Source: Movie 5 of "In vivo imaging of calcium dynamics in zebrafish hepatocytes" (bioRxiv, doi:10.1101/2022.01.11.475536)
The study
The authors made a zebrafish line to film calcium in hepatocytes of living larvae at cellular resolution, and used it to study liver calcium in several contexts, including growth, feeding, ethanol exposure and laser ablation of cells.

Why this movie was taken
It belongs to the ethanol part, used as a model of acute liver stress. Two 6 dpf Tg(fabp10a:GCaMP6s) larvae are shown side by side: left, untreated control; right, larva kept in 2 % ethanol (EtOH) for 18-22 hours before imaging. Hepatocytes express the calcium sensor GCaMP6s (green, brighter when cytoplasmic calcium rises). The view is the left liver lobe of larvae mounted in agarose; the paper says tubocurarine, a neuromuscular blocker, was used for immobilisation. By the methods, confocal stacks had planes 6 µm apart over about 90 µm and were analysed as maximum-intensity projections; the movie is probably such a projection. One stack every 45 s, 20 frames, clock 00:00 to 14:15 (mm:ss). Scale bar 50 µm. Orientation is not stated for this movie.

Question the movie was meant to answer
How does calcium behave over time in individual hepatocytes and across the liver in the ethanol-treated larva compared with the untreated one?

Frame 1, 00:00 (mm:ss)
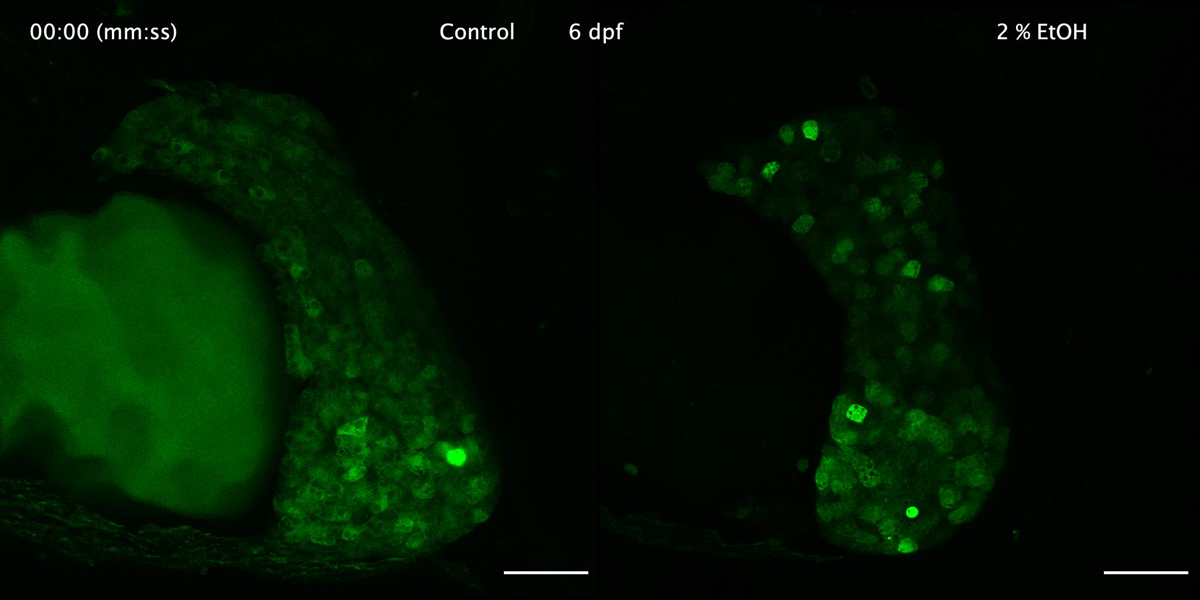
The left liver lobe is mostly hepatocytes, cells that handle nutrients, make bile and detoxify ethanol. In hepatocytes generally, hormones or ATP raise IP3, which releases calcium from the ER. Pumps then restore the low resting level, and gap junctions can pass the signal to neighbours. These transients help control glucose output, bile secretion and mitochondrial metabolism. Ethanol oxidation yields acetaldehyde and oxidative stress, which can disturb calcium stores and fat handling, so the experiment asks whether 18-22 hours of exposure changes calcium in single cells and across the lobe.

In the control, most hepatocytes share a modest GCaMP6s signal, consistent with low resting calcium, though one rounded cell near the lobe's edge is very bright, with a weaker bright neighbour touching it. The large glowing mass beside this lobe, with fold-like indentations, is probably the autofluorescent lumen of the intestinal bulb; yolk is nearly used up at this age.

The ethanol-treated liver is patchier: scattered bright hepatocytes, one at the lower margin, sit among dim ones, suggesting that calcium is raised cell by cell. Several contain round, sensor-free vacuoles. They could be lipid, since 24 hours in 2 % ethanol induces steatosis in younger larvae (PMC5117223), but many control hepatocytes show similar holes, so they are not specific to ethanol and some may be nuclei. One round, intensely bright body about 7 µm across, smaller than a hepatocyte, may be a dying cell. Uneven reporter expression could also contribute, and one time point cannot separate a transient from sustained elevation. The narrower lobe may reflect individual variation.

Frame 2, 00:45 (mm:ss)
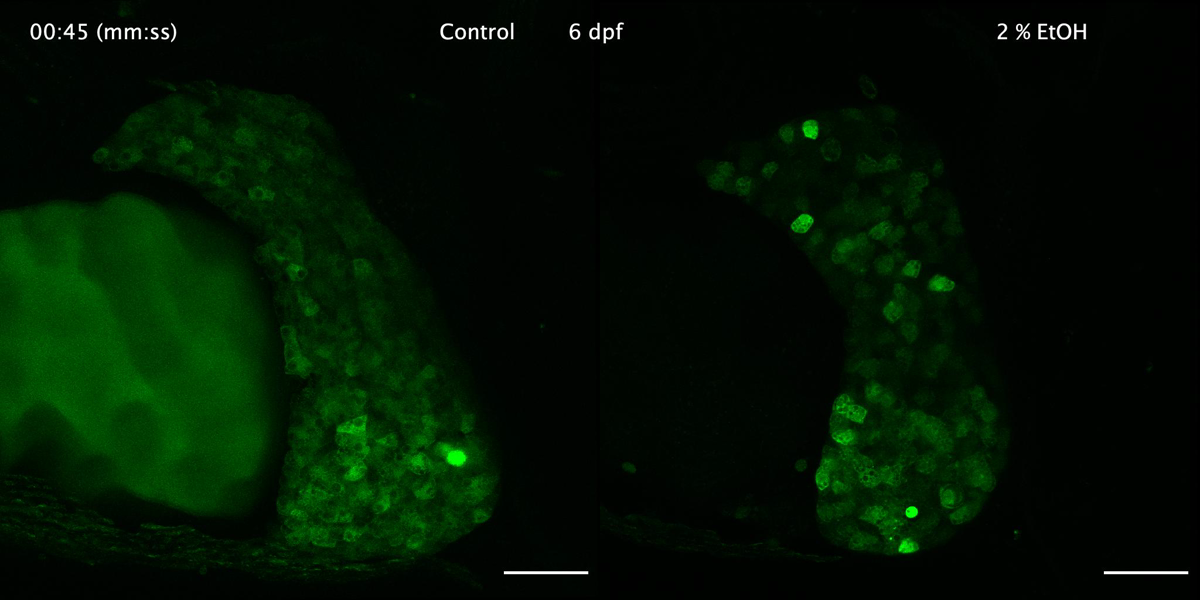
In the ethanol-treated liver, individual hepatocytes are raising and lowering calcium independently. Within 45 s one cell on the lobe's inner edge brightens strongly and another in the mid-lobe more modestly, while a bright cell near the upper tip and a vacuole-filled one in the lower lobe fade. GCaMP6s protein cannot be made or lost that fast, so uneven expression cannot explain these switches. They fit brief store release followed by pumping back, though the trigger is unseen. Neighbours do not follow, so no wave is evident, but a fast one could pass between stacks. A few cells, including the lower-margin cell and the small round body, stay bright, which suggests sustained calcium overload or damage.

The control hepatocytes barely change, and their single very bright cell and its touching neighbour persist. The autofluorescent contents of the intestinal bulb reshape around its folds, as expected if gut motility is stirring them.

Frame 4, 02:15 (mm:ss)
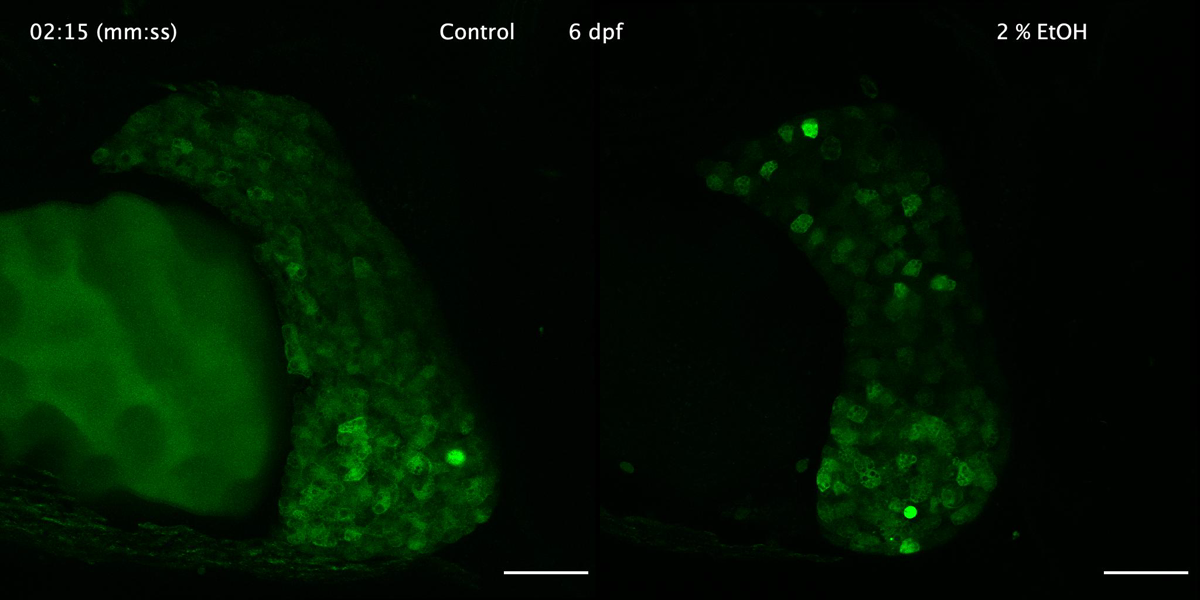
Single hepatocytes in the ethanol-treated liver keep taking turns, each raising calcium and then clearing it on its own schedule. The inner-edge cell stays high for about 45 s and has largely dimmed by 02:15. A vacuole-filled cell in the lower lobe lights at 01:30 and is already fading as others brighten near the outer edge and upper tip. Rises appear within one 45 s interval, while several declines take one or two. GCaMP6s releases calcium within seconds, so the slow fall probably reflects the cell itself: lingering release or influx, or pumps slowed by stress. Vacuolated cells that rise and fall can evidently still clear calcium, so vacuoles alone do not mark dying cells. The small round body stays bright throughout, which still suggests damage.

No spreading front links the active cells. In the control, most hepatocytes stay steady, but the cell touching the very bright one loses most of its extra signal by 01:30 and is near background at 02:15, while the bright cell itself barely changes. The untreated liver therefore also has a calcium decline of its own. The gut contents reshape again; tubocurarine blocks skeletal muscle, so smooth-muscle motility can continue.

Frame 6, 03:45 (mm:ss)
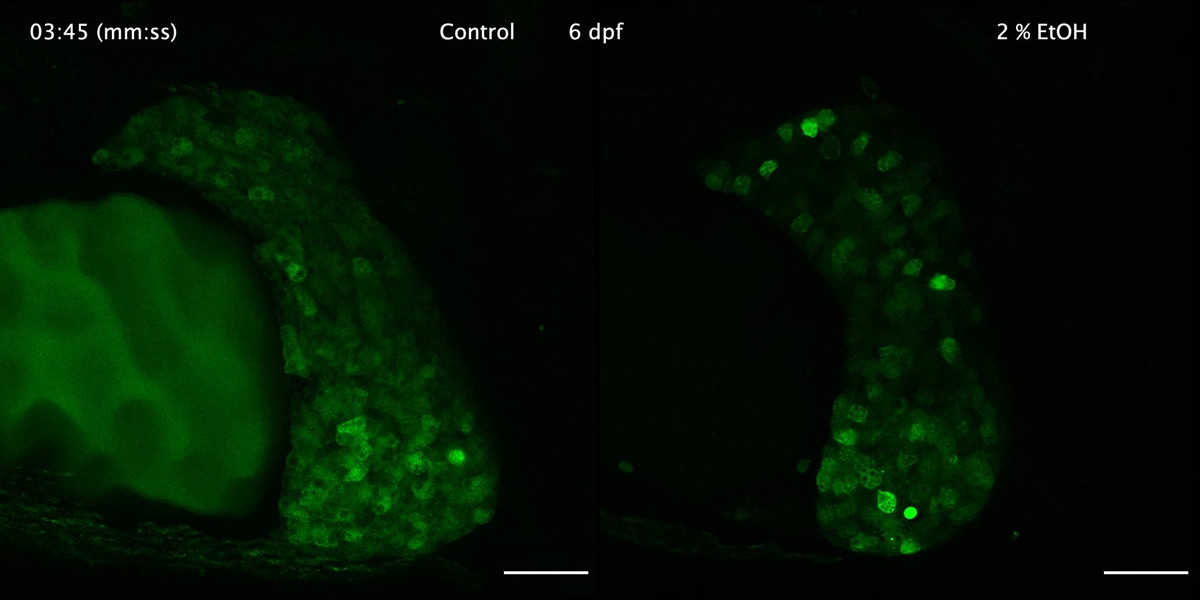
Calcium activity in the ethanol-treated liver keeps moving from cell to cell, and the transients differ in shape. A vacuole-filled hepatocyte beside the small round body switches on within 45 s and is still high at 03:45, its cytoplasm glowing around the sensor-free vacuoles. An outer-edge cell instead climbs over both intervals, and a cell further down that edge lights only at 03:45. Two other cells, one mid-lobe and one vacuolated, drop within 45 s, while one on the upper inner edge fades over 90 s. Such mixed kinetics suggest that each cell sets its own balance of release, entry and pumping, perhaps altered unevenly by ethanol stress.

Near the upper tip, the two hepatocytes flanking a persistently bright cell rise in turn: one by 03:00, which falls back, then the one on the other side by 03:45. Local gap-junction or ATP signalling from the bright cell is possible, but the group could also fire by coincidence, and no wave crosses the lobe.

Most control hepatocytes stay nearly steady. Their brightest cell, now visibly round, loses about a third of its signal above the surroundings in 90 s, so its state is changing, whether by calcium clearance or loss of sensor.

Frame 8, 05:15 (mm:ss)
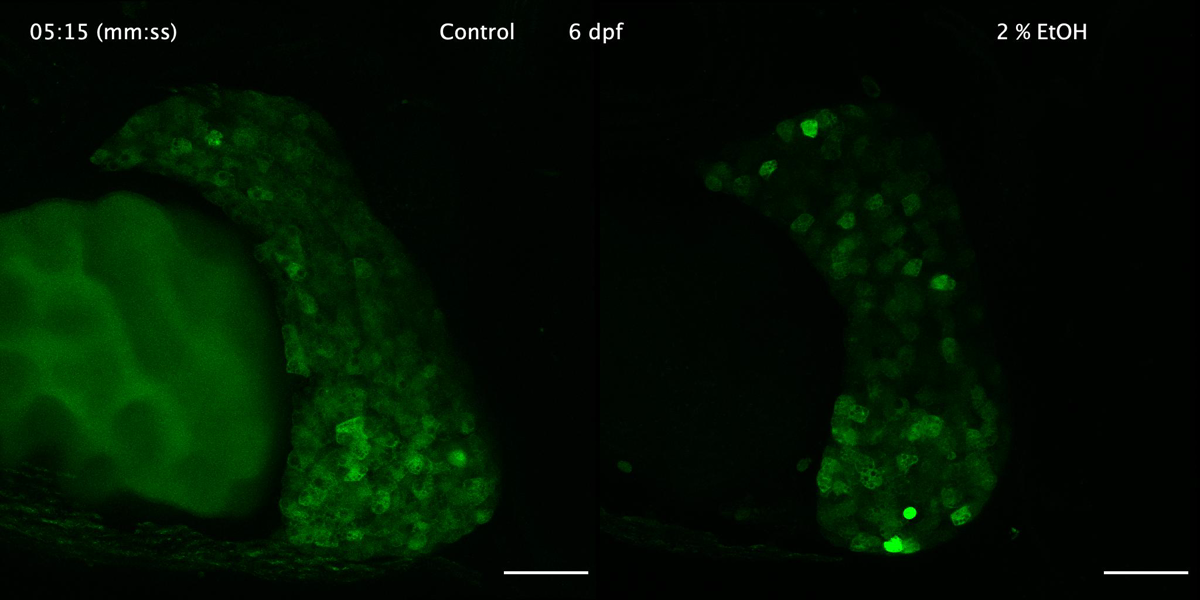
Hepatocytes at the lower margin of the ethanol-treated lobe now produce the strongest rise so far. One cell goes from dim to near the display maximum by 04:30 and is still there at 05:15. It adjoins the margin hepatocyte that has been bright since 00:00, which itself does not brighten further. Large store release with sustained entry could hold calcium high for at least 45 s, as could early injury. The long-elevated neighbour may have recruited it, but their timing cannot show this; whether the new cell recovers will help separate signal from damage.

The vacuole-filled cell beside the small round body dims by 04:30 and is near background at 05:15, again showing that a vacuolated cell can clear calcium. A lower outer-edge hepatocyte switches on between 04:30 and 05:15, while one further up that edge declines over 90 s. A small mid-lower group brightens together by 05:15, perhaps through local coupling, but no front spreads from the lower-margin event.

In the control, an upper-lobe hepatocyte brightens by 04:30 and stays raised. Isolated calcium rises therefore occur without ethanol too; the treated liver differs in how many and how strong they are.

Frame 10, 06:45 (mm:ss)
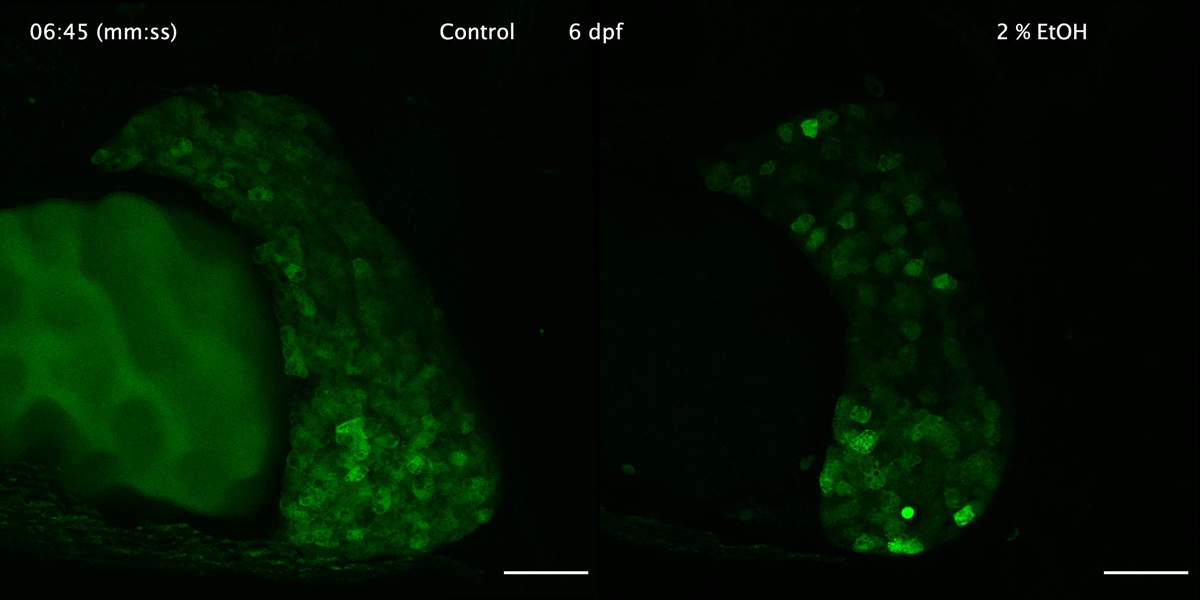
Hepatocytes in the ethanol-treated liver keep passing through separate calcium cycles, and the strong lower-margin event starts to subside. The cell that lit at 04:30 dims over 90 s, approaching the level of the adjoining, long-bright margin cell, so that both are seen side by side; a third margin hepatocyte brightens by 06:45. Partial clearance in the newly active cell argues against a fixed overload there, while the older one shows no recovery.

A hepatocyte near the lower inner edge switches on between 06:00 and 06:45, its glowing cytoplasm reduced to a honeycomb around many small vacuoles, so heavy droplet loading (if these are lipid) does not prevent calcium release. The lower outer-edge cell climbs further by 06:00 and then holds, whereas the mid-lower group fades. Two adjoining cells on the upper inner edge brighten together, again hinting at local coupling without a lobe-wide wave. The tissue shifts by a few micrometres by 06:00 while the small round body does not follow, so it may be loose or at another depth.

In the control, the upper-lobe cell returns near baseline by 06:00: a complete transient. The brightest cell fades smoothly to about a quarter of its opening signal above the surroundings; that fits slow calcium clearance, but also a rounded, dying cell losing its sensor.

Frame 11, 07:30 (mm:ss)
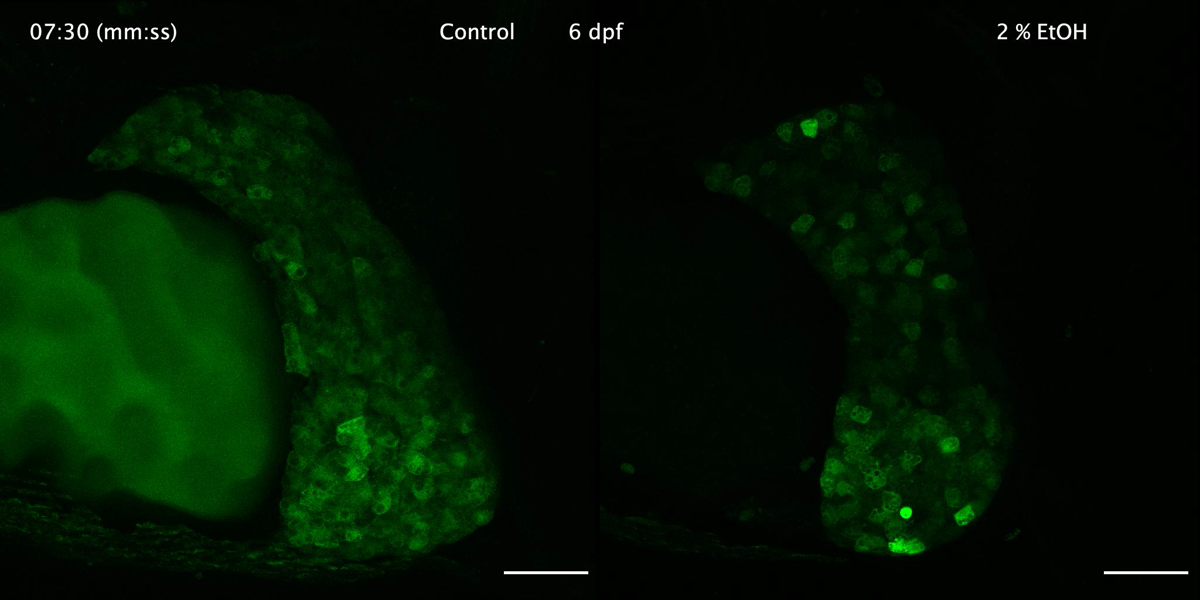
Hepatocytes in the ethanol-treated liver keep exchanging places between high and low calcium. The honeycomb-like cell near the lower inner edge falls almost to background within 45 s of being seen bright, so even heavy vacuolation leaves its pumps able to clear calcium quickly. One cell in the outer half of the lower lobe switches on as it fades, while the lower outer-edge cell, already high since 05:15, begins to dim. The vacuole-filled cell beside the small round body, which peaked around 03:00-03:45, is rising again, though to only about a third to a half of its first height. A second response after several minutes means its stores were at least partly refilled and its first rise was not a terminal release.

One member of the upper inner-edge pair drops while its partner largely holds, so any coupling between them is weak or brief. The two lower-margin cells remain bright, the newer one brightening again slightly, and the round body stays saturated.

Control hepatocytes stay nearly steady. A slightly brighter elongated cell facing the gut could be a small calcium rise, or displacement as the gut contents shift.

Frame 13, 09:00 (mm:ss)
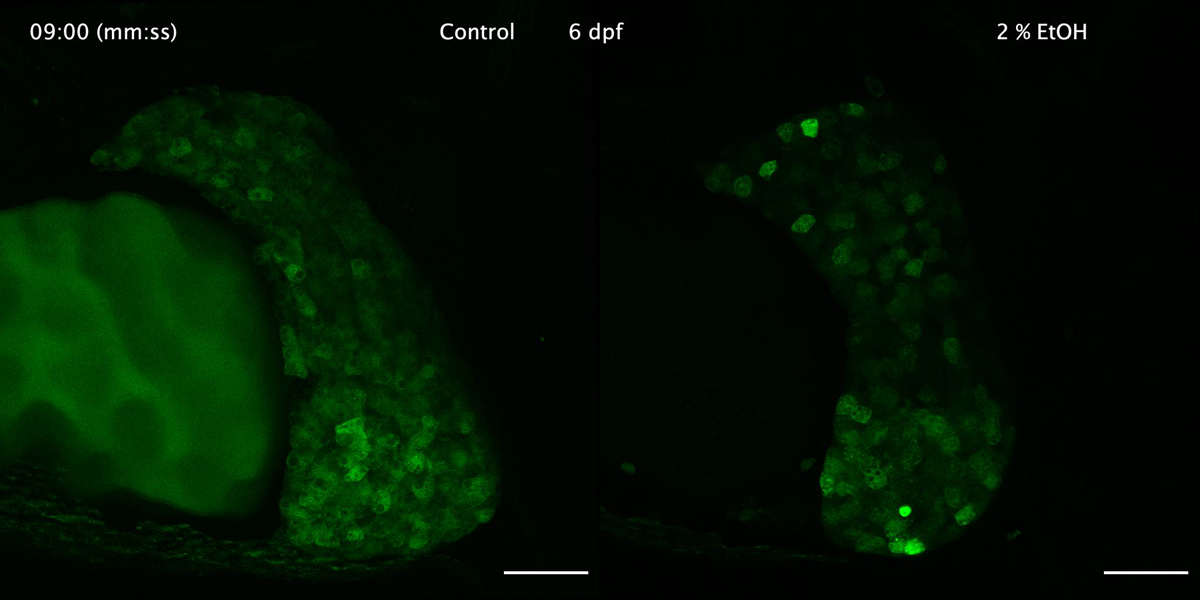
Hepatocytes across the ethanol-treated lobe are mostly clearing calcium over this interval, while a few new cells take over. The bright outer-edge cell of the mid-lobe completes a slow fade that leaves it near background by 09:00, whereas the vacuole-filled cell beside the small round body clears within 45 s; another in the outer half of the lower lobe fades over 90 s. The lower outer-edge cell drops sharply by 08:15, then partly rises again by 09:00. That resembles an incomplete oscillation, with pumping followed by renewed release or entry, though one rebound does not establish a rhythm.

A hepatocyte near the upper tip switches on by 08:15 and climbs further by 09:00. It was also high at 00:00 and again from about 03:00 to 05:15, so this cell repeats its rises every few minutes, the clearest oscillation so far. On the lower inner edge, a cell brightens beside an already active vacuolated one and both stay raised: possibly local coupling, again without a wave.

At the lower margin the two adjoining cells part: the one that lit at 04:30 continues to clear, while the one bright since 00:00 climbs. A faint signal also appears between them and the round body, perhaps another neighbour. Control hepatocytes stay nearly steady.

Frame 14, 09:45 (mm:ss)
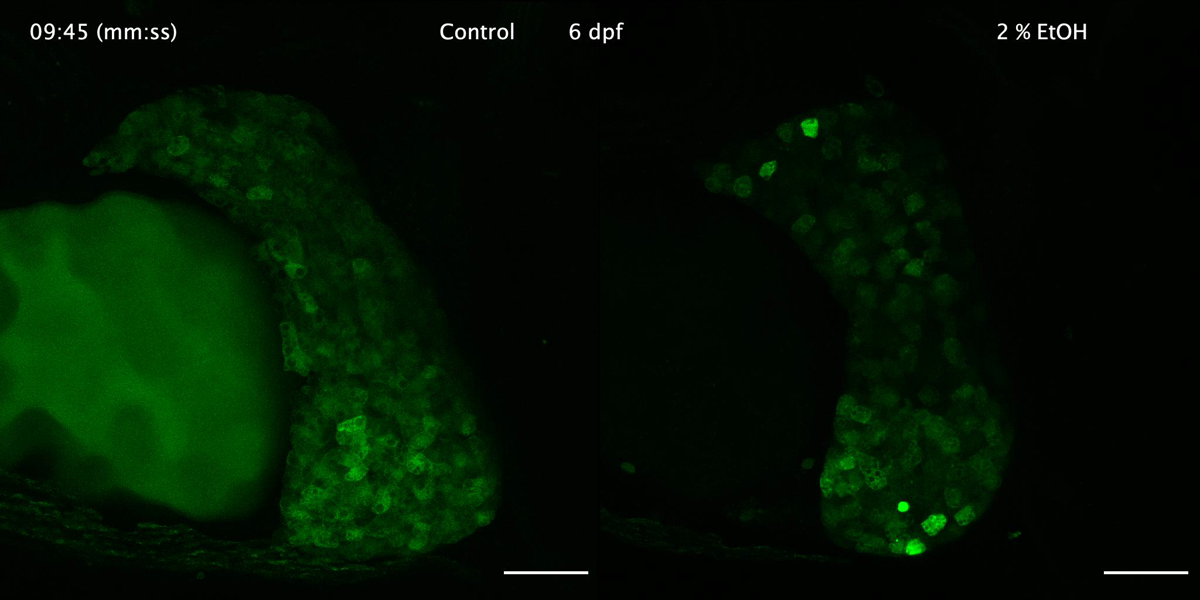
A hepatocyte between two already active cells now raises calcium strongly in the ethanol-treated liver. It lights within 45 s, between the persistent lower-margin cell and the lower outer-edge cell, which remains moderately raised. Gap-junction coupling or ATP from a stressed neighbour could have recruited it, but these cells fired minutes apart, so independent firing is equally possible. The lower-margin signal is now dominated by the compact cell that has been bright since 00:00, as the neighbour that lit at 04:30 nears clearance after about five minutes. Two touching cells thus differ: one made a long but recovering transient, the other has a truly prolonged elevation. The faint signal toward the round body also fades.

Higher in the lobe, an inner-edge cell clears most of its calcium within 45 s, while the upper-tip cell stays high. On the lower inner edge, one hepatocyte begins a moderate rise. The round body shifts a few micrometres against the surrounding cells, which suggests it is not a fixed part of the hepatocyte sheet.

Control calcium remains nearly steady; gut motion displaces neighbouring hepatocytes. Some of these show round, sensor-poor spaces, several within one elongated profile, again showing that such holes occur without ethanol.

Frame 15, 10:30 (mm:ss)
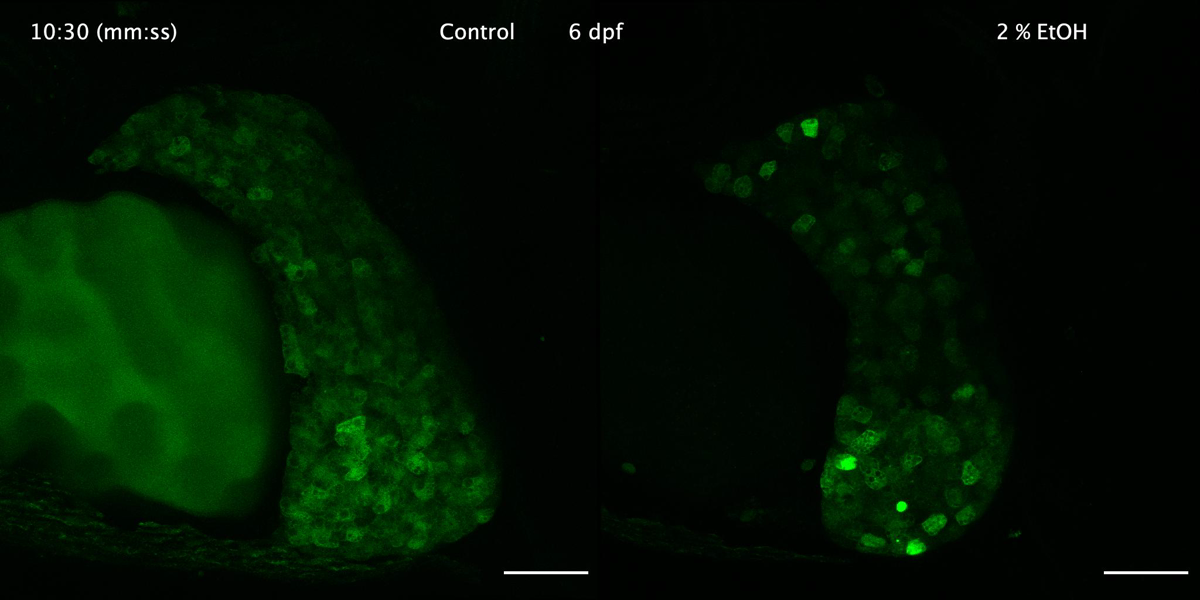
The ethanol-treated liver shifts its strongest new calcium rise to the lower inner edge, where one hepatocyte goes from moderate to near the display maximum within 45 s. It had begun to rise in the previous interval, so a further burst of store release, perhaps with calcium entry, could have topped up an existing elevation. The honeycomb-like cell close beside it, which fired at 06:45, brightens in the same interval. That fits local coupling or a shared trigger, while another vacuolated neighbour does not change, so any spread is selective.

The hepatocyte that lit between two active cells at 09:45 dims by about a third but stays clearly raised, and the compact lower-margin cell remains intense. On the outer edge, a vacuolated cell that had fired briefly at 02:15 fires again, so its stores had refilled, and a small mid-lower cell repeats its earlier rise more weakly. The upper-tip cell and the small round body stay bright.

In the control, one hepatocyte facing the gut lights within 45 s from near background. The gut contents reshape again, but neighbouring cells keep their shapes and no such cell was visible there before, so this is probably a small, isolated calcium rise.

